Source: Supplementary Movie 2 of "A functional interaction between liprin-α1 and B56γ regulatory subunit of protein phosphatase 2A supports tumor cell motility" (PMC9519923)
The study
The authors work with MDA-MB-231 human breast cancer cells in culture. They study liprin-α1, a scaffold protein found near the edge of migrating cells, and B56γ, a regulatory subunit of the phosphatase PP2A, and use siRNA to lower each protein and test what it does in cell movement.

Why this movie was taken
It is the liprin-α1 siRNA condition of a 2D random migration assay; companion movies show B56γ siRNA and control siRNA. Cells were cotransfected with the siRNA and GFP, so green marks transfected cells; it does not show where liprin-α1 is. Cells without green are not visibly transfected. The grey image is transmitted light. Cells were replated on fibronectin and recorded for 5 h with an IncuCyte system and 10x lens. Single panel, 34 frames; the frame interval is not stated, and there is no clock or scale bar.

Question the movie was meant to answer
How do cells treated with liprin-α1 siRNA move over the surface, and how do their edges and shape behave over time?

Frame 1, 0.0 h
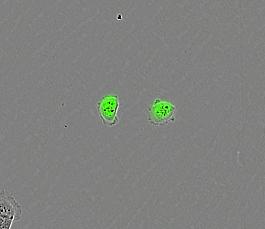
Two GFP-positive MDA-MB-231 cells, which presumably also took up the liprin-α1 siRNA, sit attached to fibronectin without touching each other, so each must generate its own direction of movement. GFP fills the cell bodies and only identifies transfected cells; it does not report how much liprin-α1 remains.

Such cells normally crawl by polymerising actin to push out a flat lamellipodium, gripping fibronectin through integrin adhesions, then contracting with myosin and releasing the rear. In earlier work, liprin-α1 and its partners were proposed to stabilise the protruding edge, and liprin-α1 was needed for adhesion turnover. Blocking its self-association, however, slowed MDA-231 cells and shrank their spread area without changing how often lamellipodia formed or how long they lasted [PMC5034239]. Its loss could therefore show as short-lived edges, poor spreading or slow movement. The assay tests whether cells can still hold a front long enough to travel.

At the start, both transfected cells are spread but compact, with only a narrow, irregular rim around the thick cell body. Small dark patches on the rim are probably ruffles or folded edge. One cell has a smooth, slightly concave side, probably a contractile, non-protruding edge, which hints at asymmetry; neither has a broad lamella. The unlabelled cell at the field's corner shows a wider thin fringe, but one partly visible cell is not a control. A single frame cannot show speed or edge stability.

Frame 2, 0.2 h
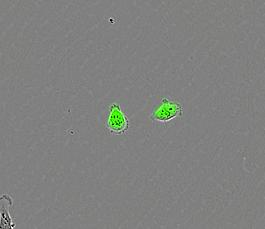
Both transfected cells have reassigned which parts of their edge protrude and which contract within about ten minutes, while their bodies have barely travelled. In the left cell, the smooth concave side has rounded out and now carries a beaded, ruffling rim, so the asymmetry noted at the start was not a fixed rear. This cell is now pear-shaped, with a broad rimmed end and a narrow end that still ruffles. The right cell did the reverse: its lower fringe has been withdrawn, leaving a smooth, taut border, while small projections persist or form on the opposite side and at one tip.

Local actin assembly probably drives the new rims, with myosin pulling in the smooth side. Measured against fixed marks on the dish, since the field itself shifted, each body moved only a fraction of a cell length, roughly away from its narrow or smooth side. The unlabelled corner cell also narrowed its fringe to a cap, so rapid edge remodelling alone cannot be credited to liprin-α1 loss.

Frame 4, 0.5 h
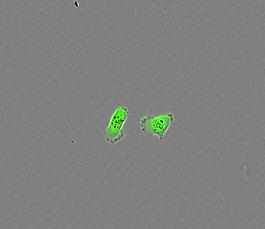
The two transfected cells are diverging: the left one divides its effort between opposite ends, while the right one has begun to follow a protrusion. The left cell first built a ruffling cap at its formerly narrow end and its body shifted that way, while the opposite rim shrank. It then pushed a thin lamella, visible as a dimmer GFP layer behind a ruffled edge, from that same opposite end. Now drawn into a rod with smooth flanks, it is probably contracting along its sides between two competing, adhered fronts, with little further net travel.

The right cell put out a fan toward its neighbour and a small lobe from its smooth border, so that border was not a committed rear either. The lobe shrank to a corner, but the fan persisted as the trailing tip pulled in, and the body advanced about a third of a cell length. Protrusion can therefore still drive movement. The unlabelled cell has left view, leaving no comparison.

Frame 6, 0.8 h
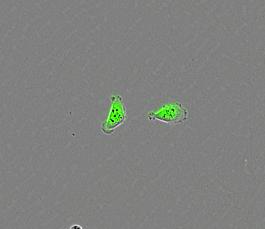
The right transfected cell has reversed its polarity: the smooth border that looked like a contracting rear became the front. Within about ten minutes it pushed out a broad, square-ended lamella with a ruffled edge, directed away from its neighbour, while its body stretched but hardly moved. The body then advanced into that lamella, and the old fan shrank to a narrow, ruffled tail. Actin assembly probably extended the front before myosin pulled the body up, with the tail adhesions giving way only partly. The body moved about a third of a cell length, roughly undoing its earlier advance, so that fan was not a lasting front. No contact between the cells is seen to prompt the turn.

The left cell still competes with itself. It built a cap at the end farther from the first lamella, then that cap collapsed to a thin ruffled tip while the opposite end narrowed, and its body stayed almost in place. Short-lived fronts fit liprin-α1 loss, but controls are needed.

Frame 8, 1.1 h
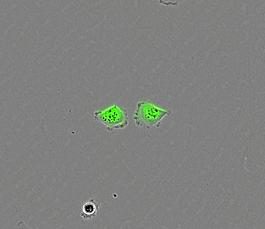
The right transfected cell has reversed again: its ruffling tail became the front and its recent front became the rear. Within about ten minutes the tail widened into a thin, ruffled fan facing its neighbour, while the old lamella collapsed to a smooth, rounded end, probably as its adhesions let go and myosin pulled it in. The body then flowed into the fan and flattened, leaving a pointed tail. It travelled about half a cell length, so traction, contraction and rear release still work; what fails to last is the choice of front.

The left cell turned its long axis by roughly a right angle with little net movement. Its lower cap gave way to a ruffled side lobe, the opposite tip pulled in to a smooth corner, and a new rim formed facing the neighbour. The cells are closer but still apart, so contact did not trigger these turns.

A rounded unlabelled cell shifted quickly, then stayed put with small projections, so it was probably drifting before gripping.

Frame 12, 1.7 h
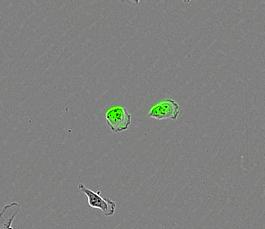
Both transfected cells can still make working fronts, but they keep choosing new ones. In the left cell, a lower lamella collapsed as its opposite tip ruffled, then a rim facing its neighbour took over. That front widened and swung downward while the other end rounded up, and the body advanced about a third of a cell length.

The right cell reversed yet again. Its pointed tail became a thin, ruffled lamella, but the opposite end also kept protruding, so opposing traction probably stretched the cell into a rod. The fan facing the neighbour then withdrew to a taper, and the body shortened and moved about half a cell length outward, roughly cancelling its last advance. The facing rims had come close with a gap still visible, so a brief unresolved touch is possible.

The rounded unlabelled cell extended lamellae, flattened and became a spindle with a ruffled front, supporting late attachment. It too shifts its protrusions, so instability alone does not identify liprin-α1 loss.

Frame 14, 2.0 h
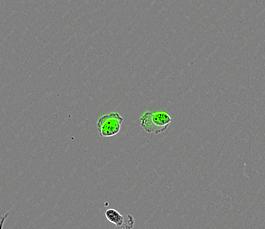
Both transfected cells move their front again, in different ways. In the left cell the lamella travels around the perimeter: the body first drew down into the lower front, a new fan opened on the side away from its neighbour, and the ruffling rim now crosses the top. The former lower front is now a smooth, taut border, probably contractile. The body ended about 0.4 of a body length away, though the front kept turning.

The right cell re-protruded from its taper, briefly holding ruffled edges at both ends while its body edged outward. Its outer lamella then collapsed to a point, while a thin lamella, its broadest in a while, spread toward the neighbour and around the lower side. The body is already following, having swung back toward the neighbour by about 0.4 of a body length in the last nine minutes. Actin assembly therefore still builds large protrusions and the body can respond quickly; the weak point so far is keeping one front.

The unlabelled spindle cell kept the same front, stretched, then pulled in its long tail and jumped nearly a body length. It is one cell, so the contrast cannot be assigned to liprin-α1.

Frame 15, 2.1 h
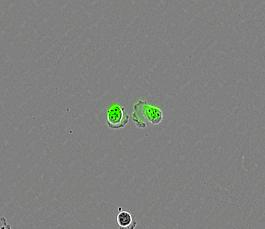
The right transfected cell keeps its front this time and moves with it. The lamella facing its neighbour widened into a thin crescent with a heavily ruffled margin, the fringe along the lower side disappeared, and the pointed outer tail became a blunt, rounded rear. Against fixed marks on the dish, the front edge and body both advanced about a third of a cell length. Actin-driven extension and rear retraction, probably driven by myosin, are therefore briefly coupled.

The left cell moved nearly half a body length up and toward its neighbour, into its recent front, but that front did not last: its upper edge is now smooth, and a new ruffled rim has grown from the formerly taut lower border and the neighbour-facing side. Protrusion has thus switched sides within about nine minutes. A narrow gap still separates the cells.

The unlabelled cell kept its heading, moving most of a body length as it rounded up behind a small front, so a compact shape does not preclude persistence.

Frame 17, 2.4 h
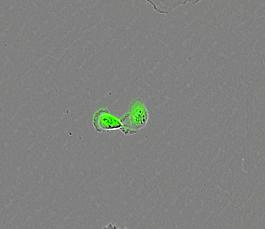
The two transfected cells now appear to meet, and the left one turns away while the right one follows its front. The left cell first shifted downward and stretched obliquely, ruffling at both ends, with its neighbour-facing rim almost against the right cell's lamella. That rim then collapsed to a sharp point with a taut lower border, the outer rim widened into a lamella, and the body moved outward by about a third of its length. This could be contact inhibition of locomotion, but the outer rim already existed and earlier reversals needed no contact.

The right cell spread its lamella downward and kept its heading, its body advancing most of its own length against fixed marks. The lamella now converges on the left cell's point, where overlap or adhesion cannot be resolved. Holding this front for about 20 minutes means that lowered liprin-α1, if achieved here, does not prevent short directed runs.

The unlabelled cell has largely left view, while another's broad edge advances into the field.

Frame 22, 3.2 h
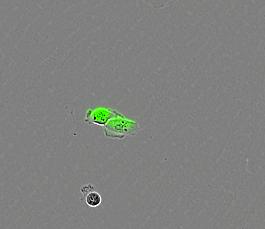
The two transfected cells have met and stay pressed together for at least 35 minutes, so contact redirects protrusion without separating them. The right cell's lamella first wrapped around the left cell's point as its body kept advancing. Its movement then slowed, with the facing lamella largely gone by 2.9–3.0 h. Its outer end stretched into a thin tail with a ruffled tip, which was then withdrawn, and a broad new lamella opened on its lower side. Actin assembly probably shifted to the free edge, but the abrupt front changes seen before contact could also explain this.

The left cell pulled in its point and most of its outer rim, paused, then rebuilt that rim and crept outward. Net movement was about half a body length for it and nearly one for the right cell, which still ended farther along its pre-contact heading. Sustained apposition weakens simple contact repulsion as the explanation; whether junctions formed is unknown.

An unlabelled cell crawled over two body diameters behind a ruffled fan despite its rounded body, so high persistence does not need full spreading.

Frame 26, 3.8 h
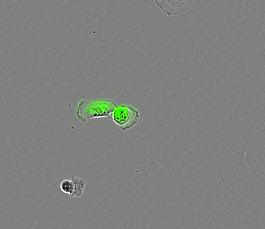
The two transfected cells slide past each other and exchange places, so contact neither stops them nor repels them. The former right cell swung its lower lamella round beneath its neighbour and pulled in its tail. Its body then followed, and it is now the elongated left cell, with a broad crescent lamella and a taut lower border. The former left cell abandoned its outer rim, protruded from the opposite side, rounded up as it passed, and now has a ruffled fan on its outer side. The brighter cell before contact is also the brighter one now, which supports this tracking, although their overlap leaves some doubt.

Each body moved about one cell length, and only a narrow contact remains. Weak cell-cell adhesion, with actin-driven fronts gripping fibronectin, probably permits this; one cell may have partly crawled under the other. The former right cell is not turned by the meeting: its outward front continues the heading it has followed since about 2.0 h, although the lamella itself was rebuilt on the way. The former left cell did reverse, which could reflect contact or simply its earlier front switching.

The unlabelled round cell travelled about two diameters, lost its fan, then opened one on the opposite side. Its persistence, stressed earlier, was therefore also temporary, weakening that contrast.

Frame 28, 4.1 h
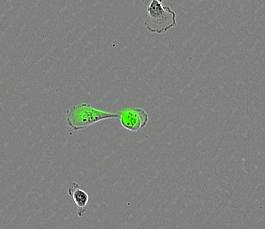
The two transfected cells migrate apart while a thinning bridge still joins them, so each outward front has now lasted long enough to produce movement. Against a fixed mark, the left body advanced about a third of its cell length and the rounded right body about two-thirds of its diameter. The left cell's lamella became a rim around a broad front, and its body tapered into a tail reaching the right cell. Myosin contraction probably moves the body forward faster than the rear lets go. The tail tip appears to have stayed with the departing neighbour, suggesting some cell-cell adhesion, although it could be gripping fibronectin or have been hidden beneath that cell earlier. The right cell's front narrowed to an outer cap but kept its heading.

The unlabelled round cell followed its new fan, swung that front downward and moved again, then protruded at both ends. A third cell entering behind a broad, ruffled lamella seems faintly GFP-positive, so it is not a safe untransfected comparison.

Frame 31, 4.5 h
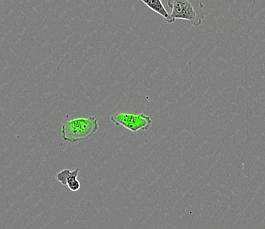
The bridge between the transfected cells lets go within about nine minutes, leaving a short spike on the left cell that is then absorbed. This fits tension on a weak attachment, but release from fibronectin could look the same. The left cell keeps moving outward after separation, while the right cell soon stalls.

The left cell opened a lamella at its top while its lower rim kept ruffling, and its body carried on away from the neighbour by about a third of its length until 4.4 h. The upper end then narrowed and collapsed into a smooth, probably contractile border, and the body turned, moving down about a quarter of its length. Its outward heading has therefore outlived both the collision and the bridge, and only now bends. The right cell edged outward, then grew a ruffled lobe back toward its neighbour as its outer rim shrank, and its body slipped part of the way back. With that rim partly rebuilt, it is now drawn out between two opposing fronts with almost no net travel.

The unlabelled cell also protruded at both ends, stretched into a spindle, then pulled in its long tail and jumped more than a body diameter into its upper lamella. It resolved the competition in favour of one end, though one cell cannot serve as the control.

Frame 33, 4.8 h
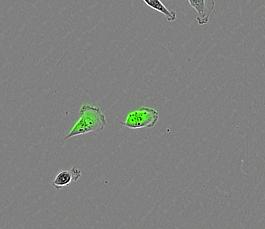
Both transfected cells resolve a competition between two edges into one front and one rear, and each then moves, although both choices are new.

The left cell first stretched obliquely, with a ruffled fan growing on its neighbour-facing side while the old lower rim persisted. That rim then collapsed into a sharp tail with taut flanks, and the fan widened over the top. Against a fixed mark, the body advanced about a quarter of its length. Actin assembly probably kept extending the fan while myosin drew in the opposite side, with tail adhesions still holding. Last interval's downward front was therefore abandoned.

The right cell became compact as its neighbour-facing lobe swung underneath, then lost that lobe to a thin spike and opened a broad outer lamella. Its body moved outward by a similar fraction.

The unlabelled cell rounded into its upper lamella, moving nearly a body diameter, then stalled and ruffled on the opposite side. It also switches fronts, so switching alone cannot be assigned to liprin-α1 loss.

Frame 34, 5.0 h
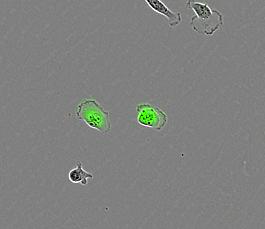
Both transfected cells keep the fronts they had just chosen, and their rears now catch up. The left cell has pulled in its long tail, leaving a smooth, taut lower border, while its fan has widened into a ruffled rim around the top and neighbour-facing side. The tail adhesions have evidently let go, probably under myosin tension, so the cell is broader as well as displaced. The right cell has absorbed the spike facing its neighbour and keeps its outer lamella, with a new ruffle on its upper inner side. Allowing for the field shift, each body advanced about a third of a cell length.

The unlabelled round cell moved most of a diameter toward its ruffled side, whose front has split into several pointed or lobed projections. The faintly GFP-positive cell that entered earlier has spread a very broad, thin lamella, so broad fronts are not confined to cells without GFP.

Over the movie, the transfected cells can protrude, contract and release. They went almost nowhere in the first 1.8 h, but later the present left cell kept one heading from about 2.0 to 4.4 h and the present right cell moved mostly outward from about 3.5 h. Fronts are thus often replaced, yet a heading can outlast them. Isolated GFP-positive cells in the control siRNA movie also replace fronts and reverse, so this switching cannot by itself be assigned to liprin-α1 loss.

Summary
Each cell crawls by extending an actin-rich lamellipodium, gripping fibronectin, and then probably using myosin to pull up the body and free the rear. Both GFP-positive cells complete this cycle, but they repeatedly reassign front and rear. Up to 1.8 h the right cell reverses several times, largely cancelling its advances, while the left cell's front collapses, reappears at other sites or travels around its edge; net travel is at most about a tenth to a sixth of the path. From about 2.0 h the right cell moves steadily toward and then past its neighbour. The cells meet at about 2.4 h, stay pressed together to 3.2 h, then appear to slide past each other and exchange places by 3.8 h. They move apart joined by a thin bridge at 4.1 h, which has let go by 4.2 h. The former right cell holds its heading until 4.4 h, about three and a half body lengths in all, then turns back. The former left cell, after reversing at about 3.3 h, moves mostly outward to the end. An unlabelled compact cell also changes fronts, yet makes faster runs.

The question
The movie answers this partly. It describes movement and edge behaviour in two cells, but cannot assign that behaviour to liprin-α1 loss. Fronts range from narrow, beaded rims to broad ruffled crescents, many replaced within 10–30 minutes, and shapes alternate between compact, rod-like and tailed. The 0.5, 0.8 and 1.1 h notes show repeated reversals; the notes from 2.1 h on show a sustained heading despite changing lamellae. If the cells exchanged places, net travel was roughly 1.3 body lengths for one and three for the other, so migration was not abolished. In the control siRNA movie, two isolated GFP-positive cells also replace fronts: one makes a long run and the other ends only about one body length from its start. Their movement per frame is similar, within the limits of unstated frame intervals. The clearer difference is spreading: the control cells cover roughly 1.4 times the area, with smoother, more continuous edges. That fits earlier work in which blocking liprin-α1 self-association reduced cell area without changing lamellipodial persistence [PMC5034239]. With two cells per condition, and GFP not measuring knockdown, this is only a lead.

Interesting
First, the right cell's tail repeatedly becomes its next front (1.1, 1.7 and 2.0 h). Retained adhesions or signalling could prime the old rear for protrusion. The reversals are clear; the mechanism is speculative. Imaging paxillin and a Rac activity sensor, alongside control siRNA, would test this.

Second, the cells apparently exchange places and separate through a bridge (3.8–4.1 h), and one keeps its pre-contact heading throughout. This suggests weak cell-cell adhesion or crawling beneath a neighbour, with little contact repulsion in that cell. The brighter cell stays the brighter one across the exchange, which supports the tracking, though overlap leaves some doubt. Two-colour labelling, membrane imaging in three dimensions and many control collisions could show whether liprin-α1 matters.

Third, the unlabelled cell moves fast with a rounded body and small front, at about twice the pace of the transfected cells in its best run. Lower adhesion might let its rear release more easily. The contrast is visible, but it rests on one cell that attached late and may have taken up siRNA without visible GFP. Tracking many cells on graded fibronectin, with measurements of adhesion, traction and liprin-α1, would test this.

